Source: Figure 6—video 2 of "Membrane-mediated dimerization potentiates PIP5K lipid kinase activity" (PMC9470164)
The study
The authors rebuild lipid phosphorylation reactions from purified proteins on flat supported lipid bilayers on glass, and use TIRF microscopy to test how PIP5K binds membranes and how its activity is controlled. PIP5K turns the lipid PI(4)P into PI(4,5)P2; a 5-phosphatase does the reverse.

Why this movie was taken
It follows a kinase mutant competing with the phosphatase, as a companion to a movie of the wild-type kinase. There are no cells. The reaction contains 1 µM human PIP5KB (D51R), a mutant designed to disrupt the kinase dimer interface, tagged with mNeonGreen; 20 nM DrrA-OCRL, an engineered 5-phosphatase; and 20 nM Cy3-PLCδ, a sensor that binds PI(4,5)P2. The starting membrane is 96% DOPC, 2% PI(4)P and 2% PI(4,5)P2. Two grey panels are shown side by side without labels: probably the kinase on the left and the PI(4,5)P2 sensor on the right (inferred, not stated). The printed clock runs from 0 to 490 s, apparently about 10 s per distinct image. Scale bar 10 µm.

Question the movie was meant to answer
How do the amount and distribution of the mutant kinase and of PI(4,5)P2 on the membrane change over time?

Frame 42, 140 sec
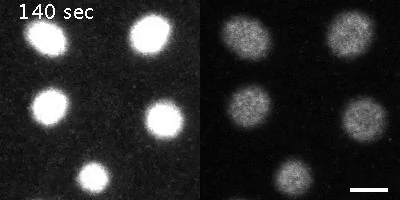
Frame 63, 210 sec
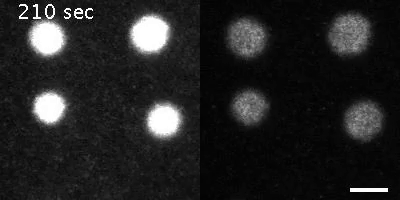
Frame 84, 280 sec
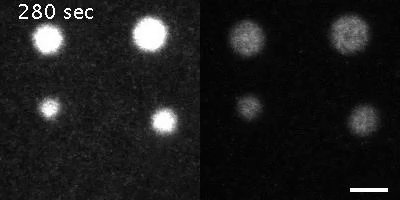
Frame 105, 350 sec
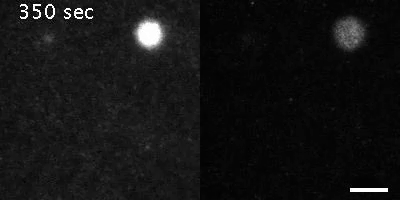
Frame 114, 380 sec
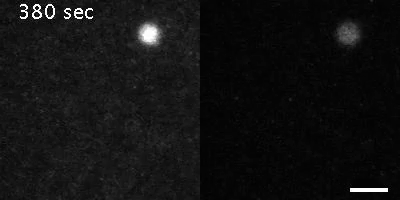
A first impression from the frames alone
All five domains may follow one critical-nucleus law, implying the mutant kinase wins at flat borders and loses only because every island is too small. Seen: the islands shrink at size-dependent rates at different times (largest about 11.7 to 10.5 µm over 210-280 s, a smaller one 10.6 to 8 µm over the same interval, last one 8.5 to 6 µm over 350-380 s). Established: a curved bistable front should obey dR/dt = c - D/R. Inference: a rough D of 0.3 µm²/s from the rounding of the elongated island (110-140 s) and c of +0.04 µm/s from the largest island's slow shrinkage predict about 75 s for 10.6 to 8 µm (seen in about 70 s) and about 35 s for 8.5 to 6 µm (seen in about 30 s). They also predict the roughly 1.5-fold rise in area lost per step, which pure curvature could not give. The positive c means a straight border should move in the kinase's favour, with an unstable critical width near 13 µm. The phosphatase's victory would then depend on how the membrane broke up, not on being stronger everywhere. The estimates are approximate and come from blurred widths in one field.

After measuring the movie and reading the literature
Shrinking lipid islands follow one size-dependent edge law
In one movie, all five membrane islands held by a weakened lipid kinase shrank faster the smaller they were, and a two-number rule fitted to their early shapes predicted when each vanished to within 30 seconds; whether this kinase would hold or win at a straight edge was not tested, because no island was large enough and none grew.

When a dimer-impaired PIP5K competes with a 5-phosphatase on a flat membrane, PI(4,5)P2 breaks into islands that vanish one by one. The paper attributes this to too little catalytic activity to oppose the phosphatase. The first reader proposed that the kinase would win at a straight border and loses only because every island is too small.

That last step is untested here. No compact island exceeded about 5.8 um radius, and 0 of 5 grew. The nearest available test is unfavourable: in Figure 6B row 4, a different field with an additional probe, 3 of 3 islands that look 13-16 um wide at 4 min were gone by 8 min (by eye).

The measurements themselves hold up. Island widths match the reader's. All 5 islands, dying between 200 and 390 s, fall on one curve, V = c - D/R, with c about 0.03 um/s, D about 0.2 um2/s and zero crossing near 6 um. Constant speed and pure curvature fit far worse.

The strongest support is a forward prediction. A bistable-front simulation fitted only to shapes at 120-170 s gave c = 0.04, D = 0.25, and predicted last-seen times of 200, 280, 330, 370 and 380 s against 200, 290, 310, 340 and 390 s observed: 5 of 5 within 30 s.

Several results weaken the sign of c. Large islands alone leave it undetermined; steeper power laws fit equally well with c near zero; a form with no critical size is only slightly worse on R>=4 um. Flat edges do move outward at 110-120 s, but area-conserving rounding gives the same signal in synthetic data. That rival fits early shapes slightly better and beats the front model in 2 of 4 islands at 180-280 s, though with constant loss it keeps islands alive far too long. With size-dependent loss it was not run.

The law also fails early. At 70-80 s every curvature class retreated at 0.23-0.44 um/s; edges behaved unevenly until about 100 s. So the phosphatase did win at flat borders while the pattern broke up.

In the one wild-type field, late edge speed is again linear in curvature, with zero speed at flat borders and a slope several times smaller. The cause was not tested.

Critical patch size is established theory for phosphoinositide membranes (PMC3285628). What is new is a measured relation in five islands. Decisive experiment: patterned D51R domains 8-40 um wide, and straight stripes, followed after 100 s.

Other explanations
1. Area-conserving rounding plus separate loss. For: fits early shapes slightly better; beats the front model in 2 of 4 islands at 180-280 s; mimics positive c. Against: with constant loss of -0.01 um/s all five islands survive to the end of the run at 440 s; with -0.012, E survives to 390 s and the other four to 440 s (observed 200-390). A version with size-dependent loss was not run and remains open. About 25%.
2. c about 0 with steeper-than-1/R collapse of small islands (finite border width, falling sensor plateau). For: AIC equal. Against: c = 0 fails in the early-shape fit. About 20%.
3. Phosphatase stronger at every border (c clearly negative). For: retreat of all borders at 70-80 s; Figure 6B row 4, 3 of 3; the -D/(R-R0) form is only 5 AIC units worse on R>=4 um; the paper's wording. Against: c<=0 fits worse in 5 of 5 islands at 120-170 s. About 15%.
4. Slow global drift. Weak sign of it on R>=4 um (about 2 standard errors), none on R>=3 um. Cannot alone explain the size dependence (time-only model AIC -258). About 5%.
5. Display or segmentation artefact: relative half-maximum on the unclipped sensor, fixed threshold and disc fits agree. Below 5%.

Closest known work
Nearest opened: PMC3285628 (A Bistable Model of Cell Polarity). Same: in bistable phosphoinositide membranes, patches below a critical radius dissolve and larger ones advance as fronts; the radius depends on the enzyme ratio. Differs: theory and simulation with PI3K/PTEN. What is left as new: a measured edge-speed-against-size relation for 5 islands of one reconstituted kinase-phosphatase membrane, and the wild-type/mutant difference in slope.
PMC9470164 (source, opened): same movie, reports disappearance only.
PMC8617498 (opened): reaction-size dependence through low copy-number noise, not border curvature.
PMC7279886 (opened): Rab5 domains on supported bilayers; no curvature law in passages read.
PMC11405805 (opened): later PIP5K paper; nothing relevant returned.
PMC13483921 (opened, a check, abstract only): kinase-phosphatase pair making travelling waves.
PMC5481797, PMC5362241 (search abstracts only): bistable fronts in actin and RhoA systems.
Hansen et al. 2019, which introduced this reaction, could not be read, so prior reporting there is not excluded.

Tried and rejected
First level-set simulation favoured c = 0, D = 0.1 for the front model but at rms 1.38 um, a poor fit; replaced by the phase field after disagreement, with the fault not traced, and its values are not used. Late rows of that call's island tables are background segmented after islands vanished. Constant-speed, pure 1/R and time-only models rejected. Local edge velocity rejected as proof of positive c. Not run: area-conserving model with size-dependent loss; pixel measurement of Figure 6B (image not available in the sandbox, so judged by eye).

